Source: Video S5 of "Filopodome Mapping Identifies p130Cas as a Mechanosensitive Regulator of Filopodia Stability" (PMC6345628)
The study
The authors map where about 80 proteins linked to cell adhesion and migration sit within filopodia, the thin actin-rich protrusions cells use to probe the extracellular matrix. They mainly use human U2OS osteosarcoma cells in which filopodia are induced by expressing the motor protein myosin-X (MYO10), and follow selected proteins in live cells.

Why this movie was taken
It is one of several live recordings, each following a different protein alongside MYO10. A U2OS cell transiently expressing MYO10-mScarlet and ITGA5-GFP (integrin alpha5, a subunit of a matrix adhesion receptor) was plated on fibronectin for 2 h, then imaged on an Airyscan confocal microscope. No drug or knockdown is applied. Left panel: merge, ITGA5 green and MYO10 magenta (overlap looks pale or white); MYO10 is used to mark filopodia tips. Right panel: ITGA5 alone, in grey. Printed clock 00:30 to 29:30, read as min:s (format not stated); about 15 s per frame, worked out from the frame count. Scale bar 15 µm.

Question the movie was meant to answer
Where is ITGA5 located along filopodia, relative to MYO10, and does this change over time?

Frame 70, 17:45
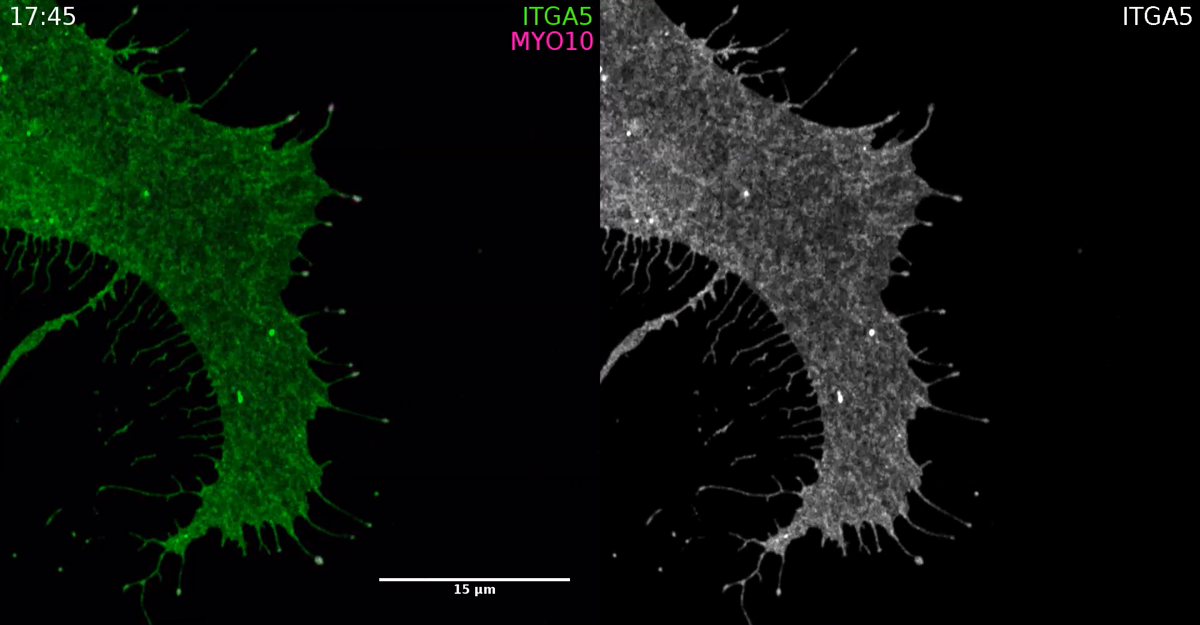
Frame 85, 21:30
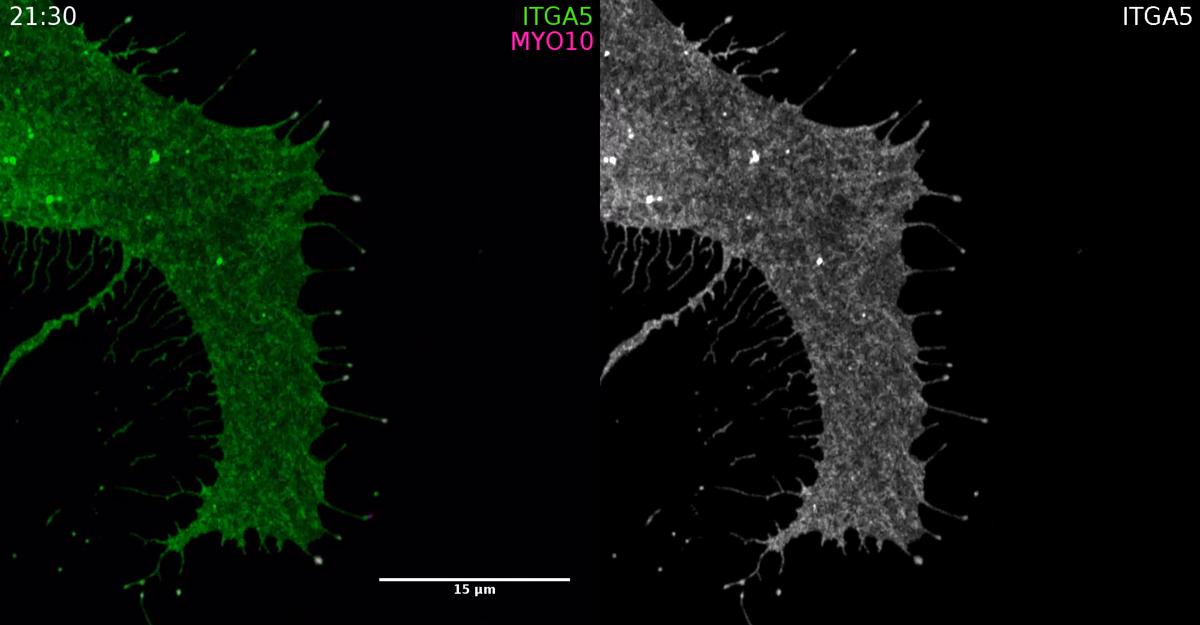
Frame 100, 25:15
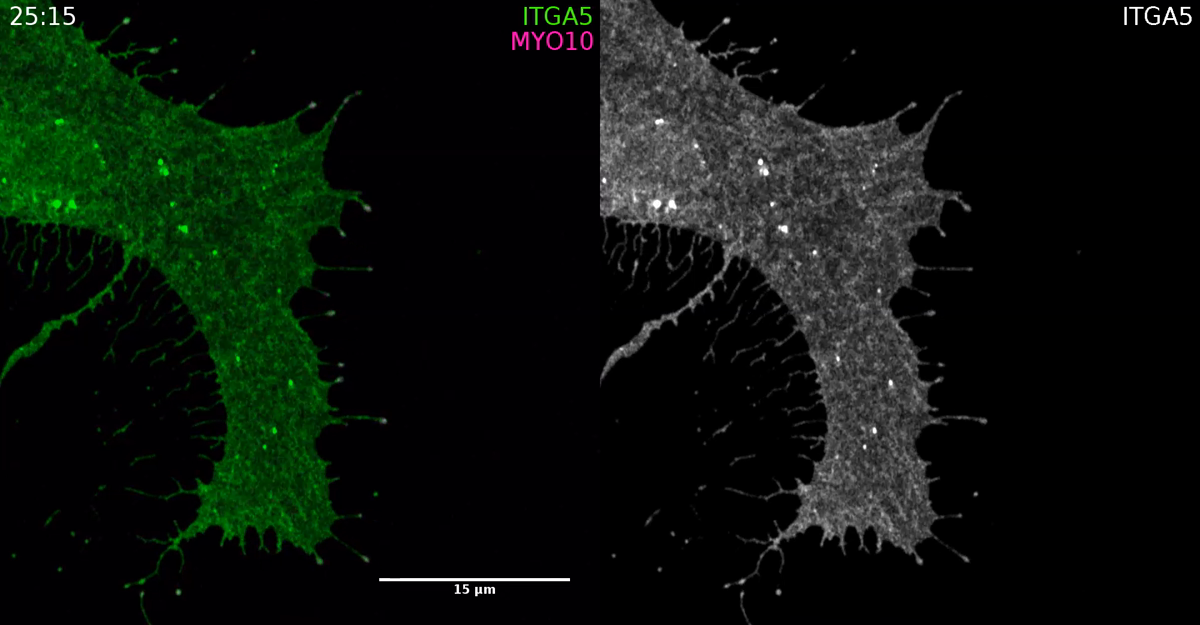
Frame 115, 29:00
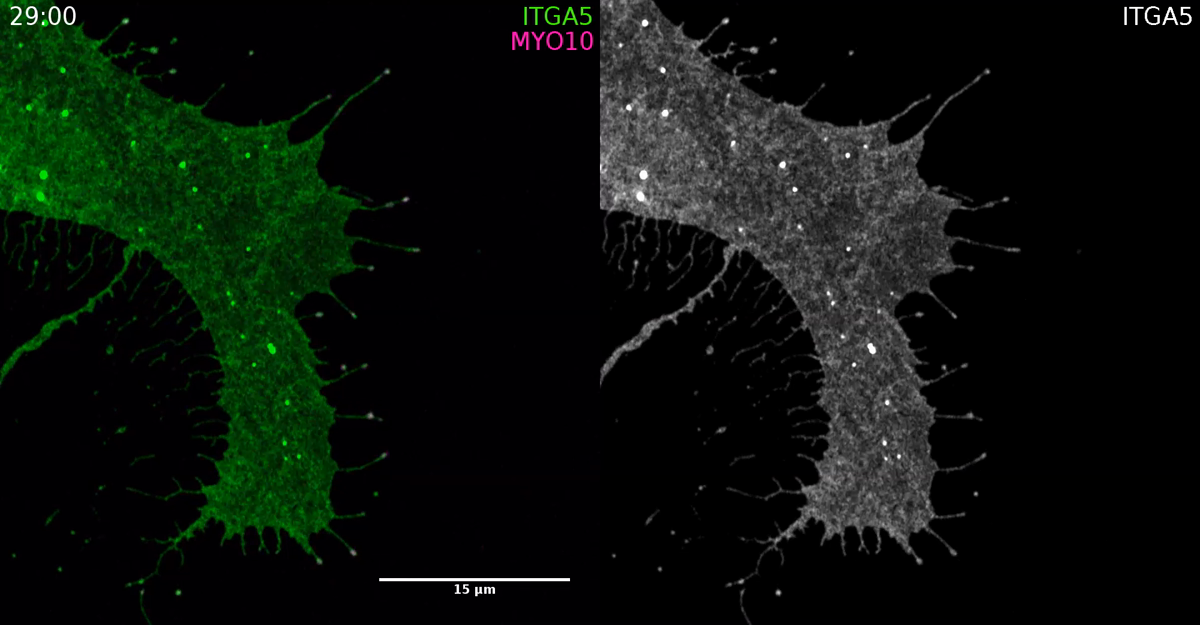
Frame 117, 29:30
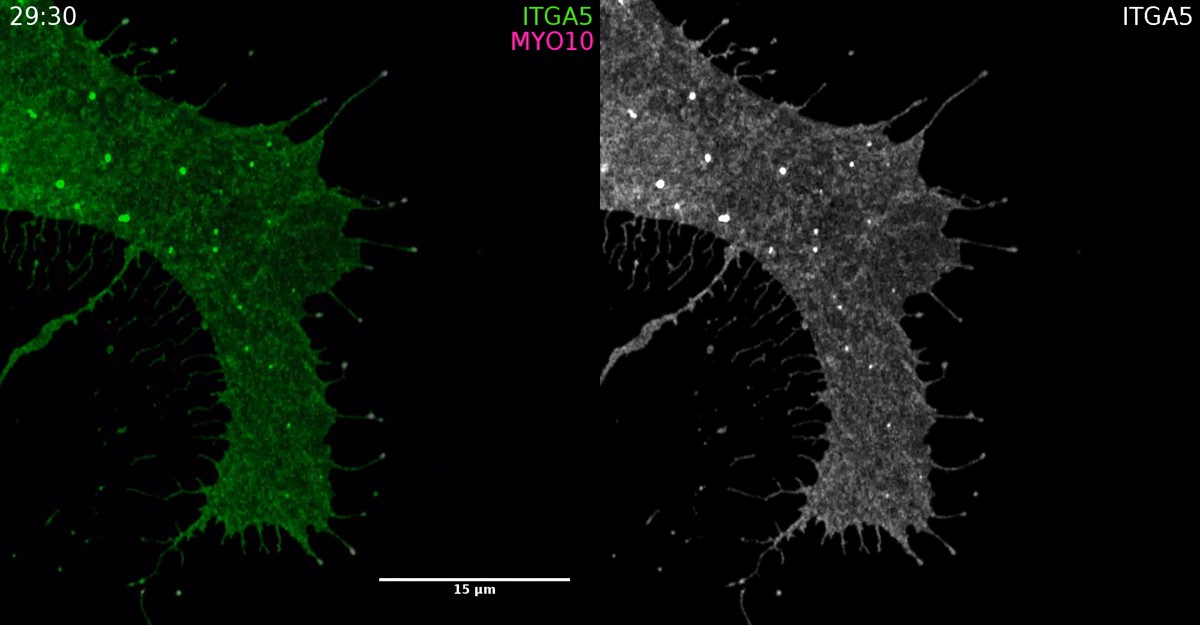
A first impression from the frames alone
A round, possibly hollow ITGA5 swelling appears late on a retraction fibre, like a migrasome forming. Seen: the thin forked end of this fibre carries no obvious swelling at 25:15. By 28:30 it carries a rounded body of about 0.6 µm that looks ring-like, and this stays in the same place at 29:00 and 29:30. Established: migrasomes are swellings that grow on retraction fibres, and integrins including α5β1 are enriched in them. Inference: this may be the start of a migrasome, or local pearling of a tube whose actin has been lost. It appears minutes after the flank stopped retreating, so active pulling on the fibre is not obviously the trigger. The earlier notes mention migrasomes only for spots left by severing, not for this swelling. A passing vesicle or debris that settled on the fibre is possible.

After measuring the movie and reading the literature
A cut-off cell thread rounds into a blob
In one cell, one forked membrane thread left by a retreating edge lost its visible link to the cell and, about four minutes later, its forked end collapsed within about 45 seconds into a round, possibly hollow body about half a micrometre wide.

What could not be tested comes first: there is no membrane, F-actin, TSPAN4 or depth channel and no cutting experiment, and the key event is one body in one cell.

As the concave flank retreats it leaves branched, ITGA5-positive threads. One ends in a Y-shaped fork that scarcely changes from about frame 52 to 109. The first reader saw a round body there by 28:30 and suspected a forming migrasome. The body is real, but the sequence differs from gradual growth on a fibre joined to the cell.

First the thread loses its visible link to the cell. Signal along its inner part falls to 2 at frames 94-95 and zero from 96, and the connected object shrinks from the whole cell to a fragment. Some 3.5-4 minutes later, at frame 110, both arms fade as a bead appears at their junction, round by frame 112. Its blurred width is 0.55 then about 0.62 µm, about twice that of neighbouring beads. In frames 114-117 the centre is slightly dimmer on average than the rim, as in a modelled shell and not a solid sphere, but the rim is uneven, with two of eight sectors dimmer than the centre. Hollow is possible, not shown.

Much of the material appears local. The head gains 18%, the rest of the fragment loses 36% and the total falls 12%; against four references that is between -15% and +6%. MYO10 is not enriched.

I favour collapse of a severed fragment. By eye, three of five elongated detached pieces condense, one by half its length in about five minutes. Two of five stay elongated to the end, delays vary from about 1 to 12 minutes, and other threads break into dots. So severing came first here but is not sufficient; what triggers collapse is untested, and tension, osmotic change, adhesion loss or actin loss remain open. Debris is essentially excluded.

The source paper uses this movie only to call ITGA5 fairly evenly distributed in filopodia; Fig. 5E shows another edge. Published work brackets the event: retractosomes form in minutes on broken-off fibres but are 50-250 nm, migrasomes form at forks over hours, and hypotonic shock inflates junctions in tens of seconds. The original retractosome paper could not be opened. What is left as new is the size and fork site after separation. A useful test is laser-cutting forked fibres under TSPAN4, actin and membrane labels in z-stacks.

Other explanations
1) Early migrasome (swelling then tetraspanin-dependent growth): about 20% as a distinct process. For: fork site, ITGA5, size at the low end of the range; a small ITGA5 gain is not excluded. Against: arms consumed in about 45 s, visible supply already cut. TSPAN4 would decide; the end product might still be called a small migrasome. 2) Tension or osmotic bulging at the junction: about 20% as the trigger, compatible with the best reading. For: such bulges form at three-way junctions in tens of seconds (PMC11900186); the (722,430) piece shortens in the same late window. Against: no stimulus; neighbouring fibres still attached show no such body; here the arms vanish. 3) Debris or passing vesicle: <3%; nothing approaches in frames 100-110. 4) Imaging artefact: <5% for the body, about 45% for the ring, because the rim is uneven. 5) Actin-driven arm withdrawal: about 10%, no actin channel.

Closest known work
Nearest opened: PMC11473597 (review): retractosomes, 50-250 nm beads in minutes along broken-off retraction fibres; migrasomes about 0.5-3 µm, hours, at junctions or tips. Same: broken-off fibre, minutes. Differs: one body of about 0.5-0.6 µm (blurred) at a fork. PMC11900186 (opened): hypotonic shock gives bulges in tens of seconds, over 80% at three-way junctions. Same site and speed; differs in a stimulus, and the passages read do not describe a severed fibre or absorbed arms. PMC9950420 (opened): swelling, then TSPAN4 recruitment; no TSPAN4 here. PMC5674152 (opened): integrin α5-GFP puncta grow gradually into migrasomes, imaged every 8 min; same protein, slower course. PMC9525614 (original retractosome paper): not available, so its movies are unchecked. Left as new: only the live sequence of separation, then collapse of a fork into a body larger than a retractosome, n = 1.

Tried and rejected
Arrival of a vesicle (nothing approaches); MYO10 accumulation (red/green falls); general focus or brightness jump (neighbouring fibres keep their shape); growth judged from a fork box alone (+18%, but the whole fragment falls 12%); other movies (no suitable label). Severing as a sufficient cause is rejected: 2 of 5 detached pieces never condense. Firm claim of a ring withdrawn because 2 of 8 rim octants are dimmer than the centre. One-threshold connectivity is unreliable (drop-outs at frames 63 and 78 at the strictest level), so three thresholds and the path minimum were used.

